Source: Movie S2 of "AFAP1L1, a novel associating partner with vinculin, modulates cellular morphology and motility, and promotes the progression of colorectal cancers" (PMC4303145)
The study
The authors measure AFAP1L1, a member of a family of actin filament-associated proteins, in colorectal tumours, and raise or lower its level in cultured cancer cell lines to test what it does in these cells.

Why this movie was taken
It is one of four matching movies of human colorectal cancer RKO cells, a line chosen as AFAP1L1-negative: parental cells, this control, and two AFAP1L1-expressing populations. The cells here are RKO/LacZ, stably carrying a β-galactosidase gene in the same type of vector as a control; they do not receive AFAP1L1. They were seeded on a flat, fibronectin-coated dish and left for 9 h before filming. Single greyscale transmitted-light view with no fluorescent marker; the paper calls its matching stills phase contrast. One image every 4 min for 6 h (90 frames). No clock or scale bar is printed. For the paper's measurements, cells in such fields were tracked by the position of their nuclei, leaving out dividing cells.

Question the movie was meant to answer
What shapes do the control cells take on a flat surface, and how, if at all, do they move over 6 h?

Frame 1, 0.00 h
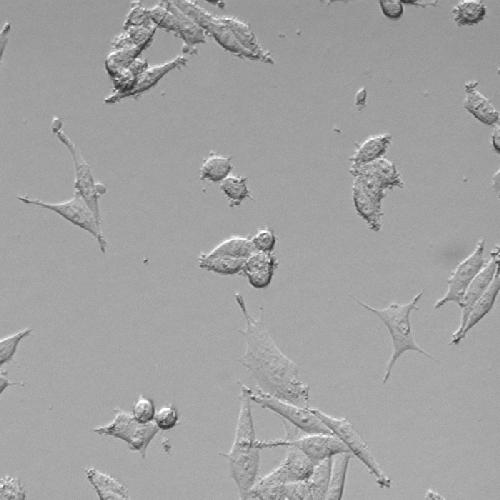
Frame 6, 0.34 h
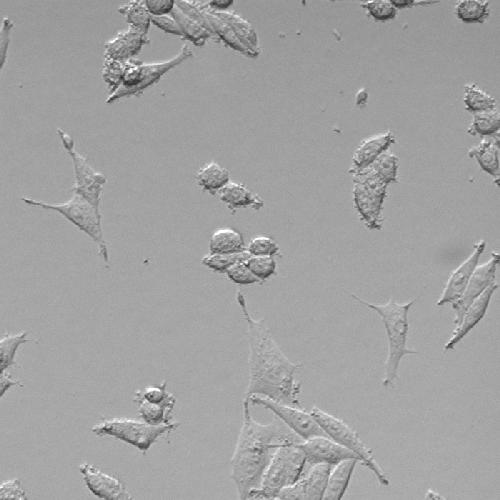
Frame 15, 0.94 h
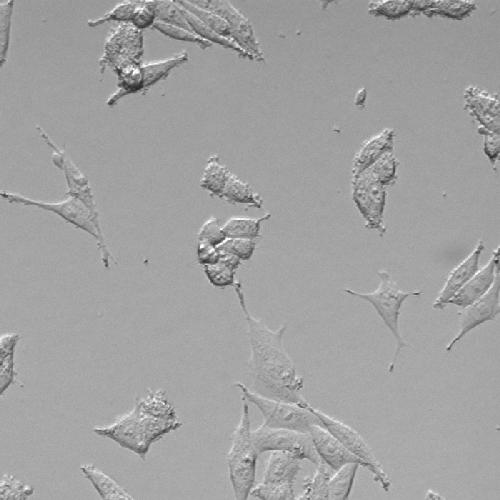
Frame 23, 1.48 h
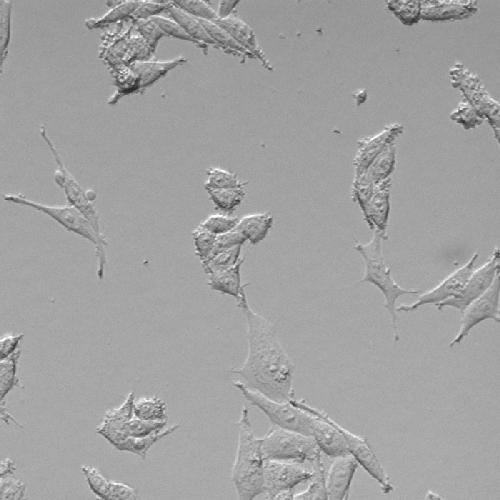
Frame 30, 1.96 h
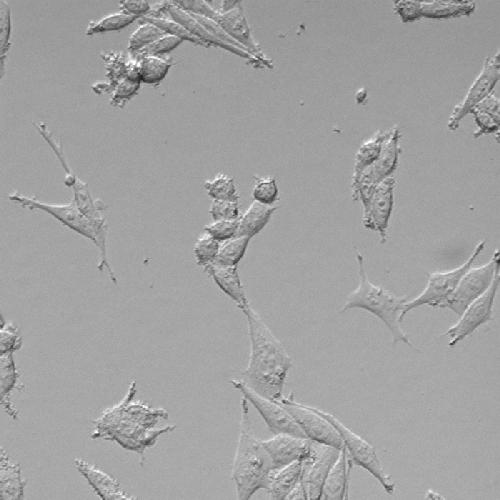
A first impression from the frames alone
A tail tip stays fixed for nearly 5 h, and a rounding cell then jumps to it and divides there. The end of this long tail stays at nearly the same place from 0.00 to about 4.9 h, although cell bodies behind it round, divide and rearrange. Between 4.99 and 5.06 h a rounding cell jumps along the tail and stops close to that tip, then divides by 5.60 h. Retraction fibres are known to anchor mitotic cells. Here an adhesion laid down hours earlier may set where a cell later divides, which links interphase shape history to division position.

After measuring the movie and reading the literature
Rounding cell jumps along its anchored tail, divides
One cancer cell kept the end of its long tail at nearly the same spot for over four hours and then, while rounding up to divide, shot about three cell-widths along the tail and divided just short of that spot, but none of the ten other elongated cells scored did this.

The count first: of 11 elongated or tailed cells that I scored as they rounded in four movies, one came to rest beside its tail tip. That speaks against any rule that an old tip predicts where a cell divides. Adhesion age, strength and force could not be tested.

The single event is real. At the edge of the lower group an elongated RKO/LacZ cell holds its outer end at nearly one place from the first frame. The tip varies with an SD of 2.6 pixels until 4.45 h, while a fixed speck shows no net drift. The body retreats, the tail thins, and neighbours divide beside it without owning it. Another process touches the tail late on, leaving a small doubt about ownership.

The tip then creeps inward and has slipped 16 pixels by 4.99 h. Meanwhile the cell rounds, loses its inner contacts and travels about 83 pixels, three mitotic diameters, in 16 minutes. It stops 23 pixels from the old tip position and is in two by 5.60 h, splitting at about 80 degrees to the tail. So division did not follow the old axis, as retraction fibres would lead one to expect.

Only one other cell made a jump of more than a diameter. It swung 47 pixels towards its remaining tail and neighbour when its lower attachment broke, then drifted back and divided near its starting point. Nine cells in the other three movies moved about 2 to 17 pixels. An isolated S3 cell with a process at each end stayed in the middle, which my first report missed. An A2 cell with one clear tail closed about 8 of 47 pixels, and another moved away from its tail. These cells were chosen and read by eye.

The simplest account of the one jump is mechanical: a contracting, rounding cell is drawn to whichever anchor is left. The movement is seen; the force, the adhesion and the cause are not.

The source paper left mitotic cells out of its tracking and does not treat this in the passages and figures examined. Fixed retraction-fibre tips and their memory role are established, and a jump along one long fibre before division is a named behaviour of outer radial glia, seen also in dissociated culture. What is left as new is one cancer cell doing something similar once. I found no printed match in ten searches. Single-tailed cells in numbers, with adhesion imaging and tail cutting before rounding, would be needed to make more of it.

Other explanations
Probabilities overlap, since causes may combine. 
1) Rolling, convection or stage shift that happened to end near the tip. Against: path along the tail, speck and neighbours did not shift, the cell then stayed still. 0.05. 
2) Pushing by the neighbour that spreads into the vacated space at frames 74-76. For: adjacent and simultaneous. Against: the cell ends beyond that neighbour's end, with a gap. It may help free the near end. 0.1 as main cause. 
3) The tail belongs to the other cell whose process touches it. For: contact at (353,449) from frame 69. Against: outer edge continuous with the outer cell, tail vanishes at the rounded cell. 0.1. 
4) Active programmed translocation as in outer radial glia. Not separable here from passive pulling; not seen in the other cells. 0.05. 
5) Memory carried by the age of the adhesion. Untestable with one outer tail; tip slips; 10 of 11 cells do not rest at a tail tip. 0.05.

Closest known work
Nearest, PMC7467727 (passages read): human outer radial glia 'jump and divide' (mitotic somal translocation), the body moving rapidly along one long fibre before division, also in dissociated culture on glass-bottom wells. Same: fast jump along one long process, then division. Left as new: one colorectal cancer cell doing something similar once on a flat dish. 
PMC10165398 (passages read): retraction-fibre tips stay in place in mitotic HeLa cells and slip in enzymatically detached ones. Same: fixed tips. Differs: no multi-diameter body shift in the passages read; here the tip slips. 
PMC7614879 (passages read): retraction fibres keep a memory of the footprint, guide spindle and respreading, and can be severed. Differs: here the division axis is nearly perpendicular to the tail. 
PMC4910015 (passages read): edge retraction in rounding correlates with spindle axis; not rest position. 
PMC7619237 (passages read): interphase elongation and nucleus position set mode and symmetry of division; those cells evade rounding, this one rounds fully. 
PMC7423972 (review, passages read): rounded cells remain attached by beta1-integrin retraction fibres. 
PMC10104879 and PMC9106588 (not opened; abstracts only): adhesion loss at mitotic entry.

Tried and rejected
My first report said S3 had no usable tailed mitosis. That was wrong: it rested on a detector whose main-movie template missed the cell. Viewing 32 more frames and a template from S3 itself found one, and it goes against the rule. More may be missed. 
First tracker for the jumping cell failed on brighter round cells and was replaced. Larger debris could not be tracked. Whole-field registration gave spurious shifts and was not used. Automatic detection also picked up blebbing interphase cells, so events were chosen by eye from montages, not blind; pre-rounding positions are read to a few px, and some of the nine have blunt ends rather than long tails. One elongated main-movie cell (frame 42) was left out because it lies partly off the frame; it moved up and returned. Micrometre calibration not attempted.

